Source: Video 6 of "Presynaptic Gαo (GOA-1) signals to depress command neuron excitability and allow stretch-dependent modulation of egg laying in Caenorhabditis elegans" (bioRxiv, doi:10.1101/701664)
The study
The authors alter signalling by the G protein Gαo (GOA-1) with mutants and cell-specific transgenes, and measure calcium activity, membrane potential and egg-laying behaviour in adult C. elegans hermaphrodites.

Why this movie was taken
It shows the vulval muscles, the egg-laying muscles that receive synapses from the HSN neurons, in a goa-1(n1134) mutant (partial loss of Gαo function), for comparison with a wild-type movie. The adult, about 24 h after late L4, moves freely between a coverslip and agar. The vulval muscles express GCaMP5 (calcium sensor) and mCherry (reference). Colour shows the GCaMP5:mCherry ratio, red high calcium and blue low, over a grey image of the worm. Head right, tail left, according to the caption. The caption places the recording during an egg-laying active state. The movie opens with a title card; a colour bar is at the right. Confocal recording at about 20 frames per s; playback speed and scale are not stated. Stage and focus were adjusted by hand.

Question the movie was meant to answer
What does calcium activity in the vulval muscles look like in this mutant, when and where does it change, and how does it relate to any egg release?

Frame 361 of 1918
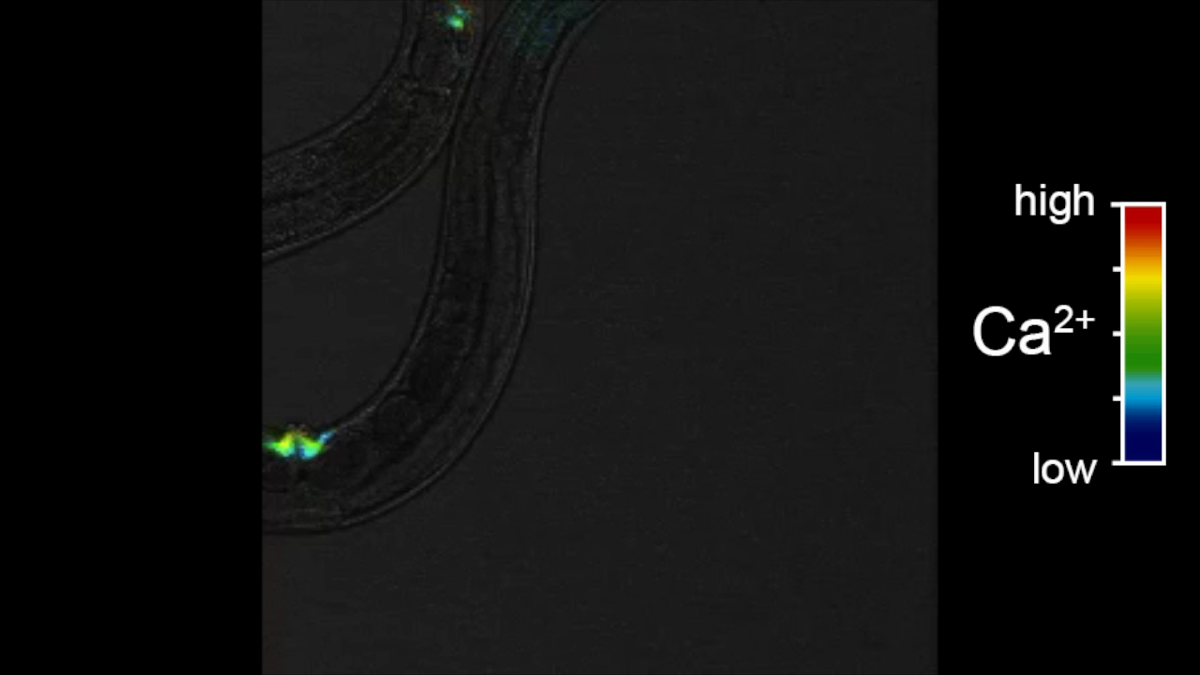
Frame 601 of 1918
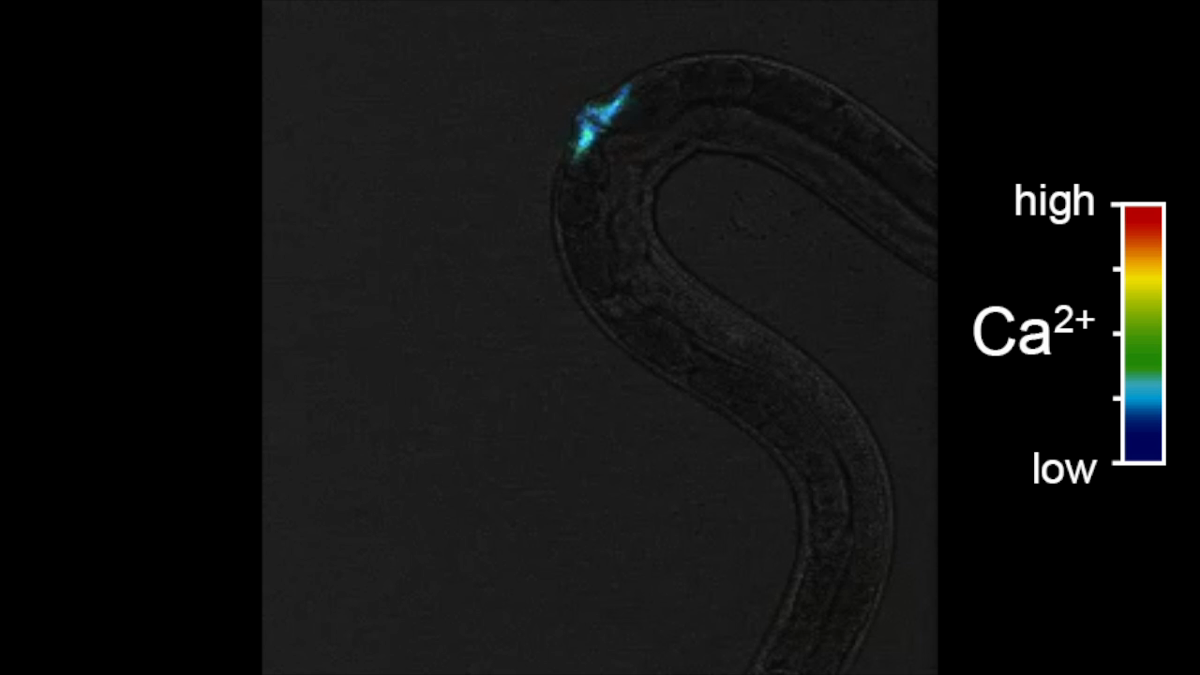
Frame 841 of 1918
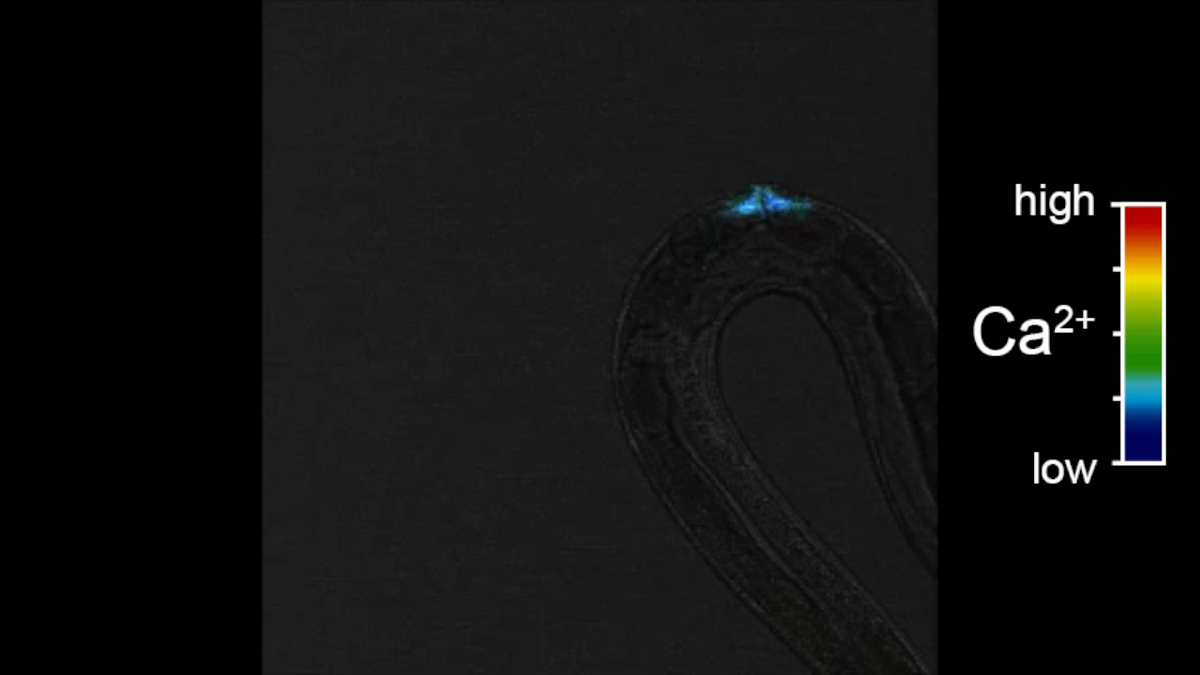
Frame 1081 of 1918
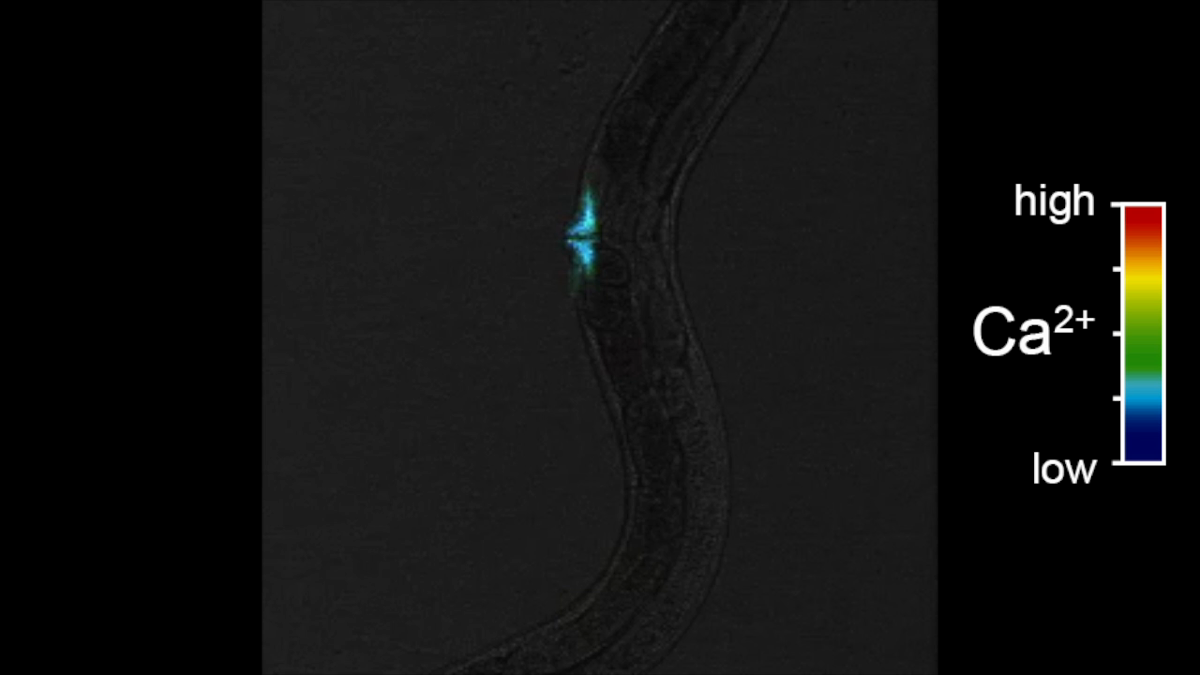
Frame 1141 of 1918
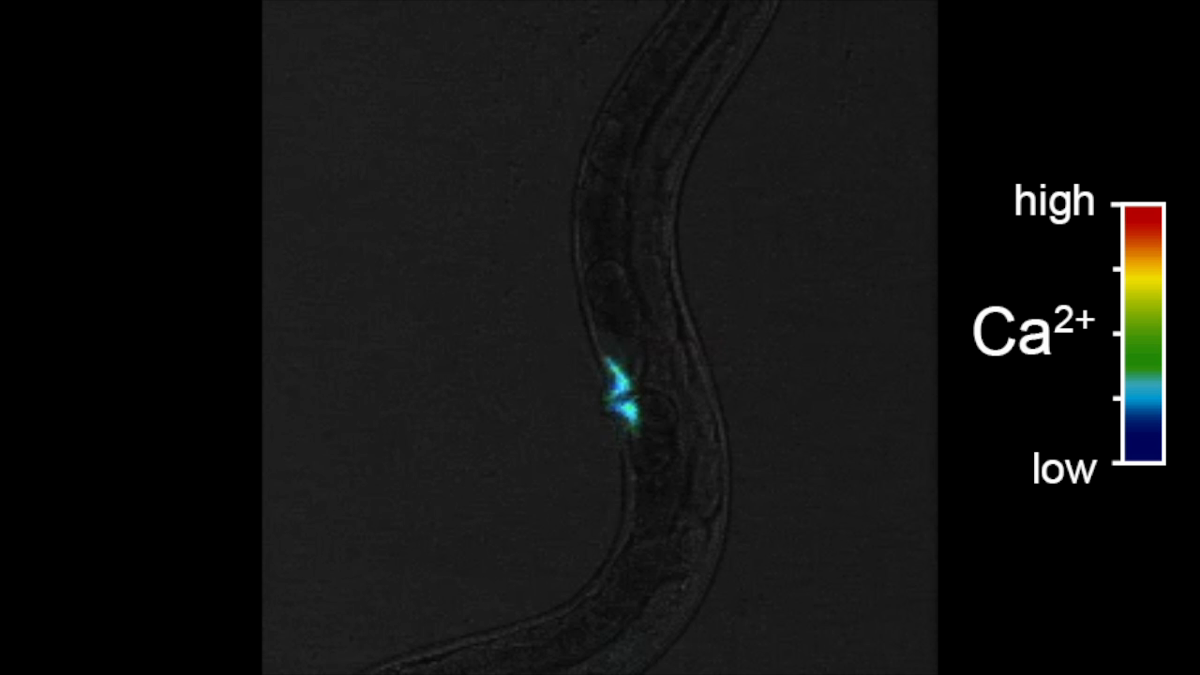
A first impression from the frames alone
The leading or only active muscle group seems to follow crawling direction: anterior in forward crawling, posterior in backing. The notes concluded that the leading side is simply not fixed, but pooling the strong asymmetric events suggests a rule. The anterior group leads at about 321 and fires alone at about 1565, both during forward crawling. The posterior group leads at about 469 and 685, and fires alone from about 1877, during backing or probable backing. The small anterior lift near 1807, before the worm backs up, also fits. Undulation waves are known to run head to tail in forward crawling and tail to head in reverse, so locomotor motor input could reach whichever group lies upstream first. That the wave is the cause is inference. Exceptions are the weak posterior twitch at 621-641, which seems to fall during forward movement, and the marginal posterior rise at 1281-1305. There are only five strong events, and direction near 1877 is uncertain.

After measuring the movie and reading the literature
Crawling direction may bias which vulval muscle leads
In one mutant worm, 6 of 6 egg-laying muscle signals with readable crawling direction began at the front when the worm crawled forward and at the rear when it backed up, but one normal worm and one worm with altered HSN neurons included at least 4, arguably 5, exceptions, so this is at most a tendency.

The deciding tests are missing: raw onset lags against signed speed in many worms, immobilised worms, and motor-neuron silencing. The nearest check available, the two other vulval movies without the one that suggested the idea, is not significant (p = 0.16; about 0.34 if one ambiguous event is counted against).

The vulva is opened by anterior and posterior muscle groups. The first reader proposed that in this goa-1(n1134) worm the group firing first follows crawling direction. I measured each lobe's colour level and read direction from the bending wave, which does not depend on stage movement. In this movie 6 of 6 direction-readable onsets fit: anterior at 321 and 1565, both forward; posterior at 469, 685 and 853 while backing, and at 1877 after backing, weakly. The reader's exception at 621 begins at a turn and counts neither way. A weak posterior rise at 145 reads, on little data, as forward and so against. The main egg-laying transient is nearly synchronous.

In wild type (Video 5), five onsets fit (481, 773, 933, 1741, 1833). Three do not: 241, 641 and, most clearly, 1449, where the posterior lobe fires almost alone while the worm advances past two stationary eggs. At 1049 the anterior lobe rises somewhat more during backing (0.25 vs 0.16), a probable fourth. In Video 7, scored by eye, five fit and one, at 1117, does not; one of the five, 1525, is not supported by the automatic trace, and several transients were not scored.

Across the three worms, anterior-first onsets were forward in 10 of 10 or 10 of 11; posterior-first onsets were 6 backward and 4 forward. Pooled p is 0.005, or about 0.02 with 1049 against, but this reuses the movie that prompted the rule and treats onsets within a worm as independent.

In the mutant the leading lobe is on the more ventrally bent side in 8 of 8 detected onsets. In wild type this fits only 4 of 10, so I do not offer local bending as the general cause. Mechanism is untested.

The source paper does not report this: Figure 4 plots whole-vulva traces, and its Discussion names VA7/VB6 input to vm1. Collins 2016 already shows bend-phased activity, twitches with adjacent ventral body-wall contraction, and asynchronous anterior and posterior firing; Brewer 2019 proposes HSN coordinates the two groups. What remains new is only a possible link to travel direction. I did not find that in print, in a search limited to open papers.

Conclusion: the pattern is real in this one movie, at most a tendency in the other two worms, and its cause is unknown.

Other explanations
1. Independent or asynchronous firing of two separate muscle groups, the direction match partly chance (about 40%). For: one worm per genotype, a rule made after seeing Video 6, 4-5 exceptions, p = 0.16 or about 0.34 without Video 6. Against: 6 of 6 in Video 6; pooled p = 0.005, or about 0.02 with 1049 against (hand-computed from the same table). Pooling includes the events that suggested the rule and treats onsets within a worm as independent.

2. A strict direction rule (under 5%). Against: Video 5 from 1449, posterior lobe nearly alone while the worm advances past two stationary eggs; Video 7 at 1117-1141, posterior first while moving forward past eggs.

3. Movement, focus or display artefact (about 10%). For: lobes change shape with bending and only a colour display is available. Against: mCherry reference; P stays at 0.31 while A reaches 0.83 for many frames; bends without signal.

4. Lobe mislabelling: unlikely in Videos 5 and 6; a real risk in Video 7, where automatic labels swapped and I relied on frames.

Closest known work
Nearest: PMC5142809 (Collins 2016, opened by keyword). Same: vulval transients phased with body bends; vm1 twitches coincide with adjacent ventral body-wall contraction, attributed to VB6/VA7; asynchronous anterior and posterior contraction without HSNs. Left as new: a possible link between which group leads and forward or backward travel, seen in three worms and not established.

PMC6363226 (Brewer 2019, opened by keyword). Same: anterior and posterior groups are not physically connected and HSN is proposed to coordinate them; single vm cells resolved. Differs: no direction analysis in the passages read.

PMC10081309 (HSN and multiple motor outputs): search abstract only, not opened. Li et al. 2013, cited in PMC5142809 for asynchrony, not opened.

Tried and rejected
Measurements against my reading:
- Video 5 at 1049: raw levels from 1045 to 1053 rise 0.25 in A and 0.16 in P during backing, i.e. anterior-led; the detector's windowed asymmetry was slightly posterior (-0.03). Left out of the main count as near-simultaneous, with the effect of including it stated.
- Video 5 at 241, 641, 1449 and Video 7 at 1117: posterior first, forward.
- Video 6 at 145: posterior first, direction weakly forward.
- Video 5 at 1113: posterior slightly first at a turn; 933 is only slowly forward (+0.5 to +2).
- Video 7 at 1525: frames show the anterior lobe first, but the automatic trace shows no lead (0.39 vs 0.40). I kept the frame reading; dropping it leaves 9 anterior-forward events.
- Bend gradient explains Video 6 but fails in Video 5.

Other limits: Video 7 body segmentation failed, PCA lobe labels swapped near 801 and 1120, and several of its transients (e.g. 605-720, 970, 1890) were not scored. Video 5 at 561 dropped (posterior lobe at top of scale); 1449 was missed by the detector because the vulva was at the edge, and added by eye.

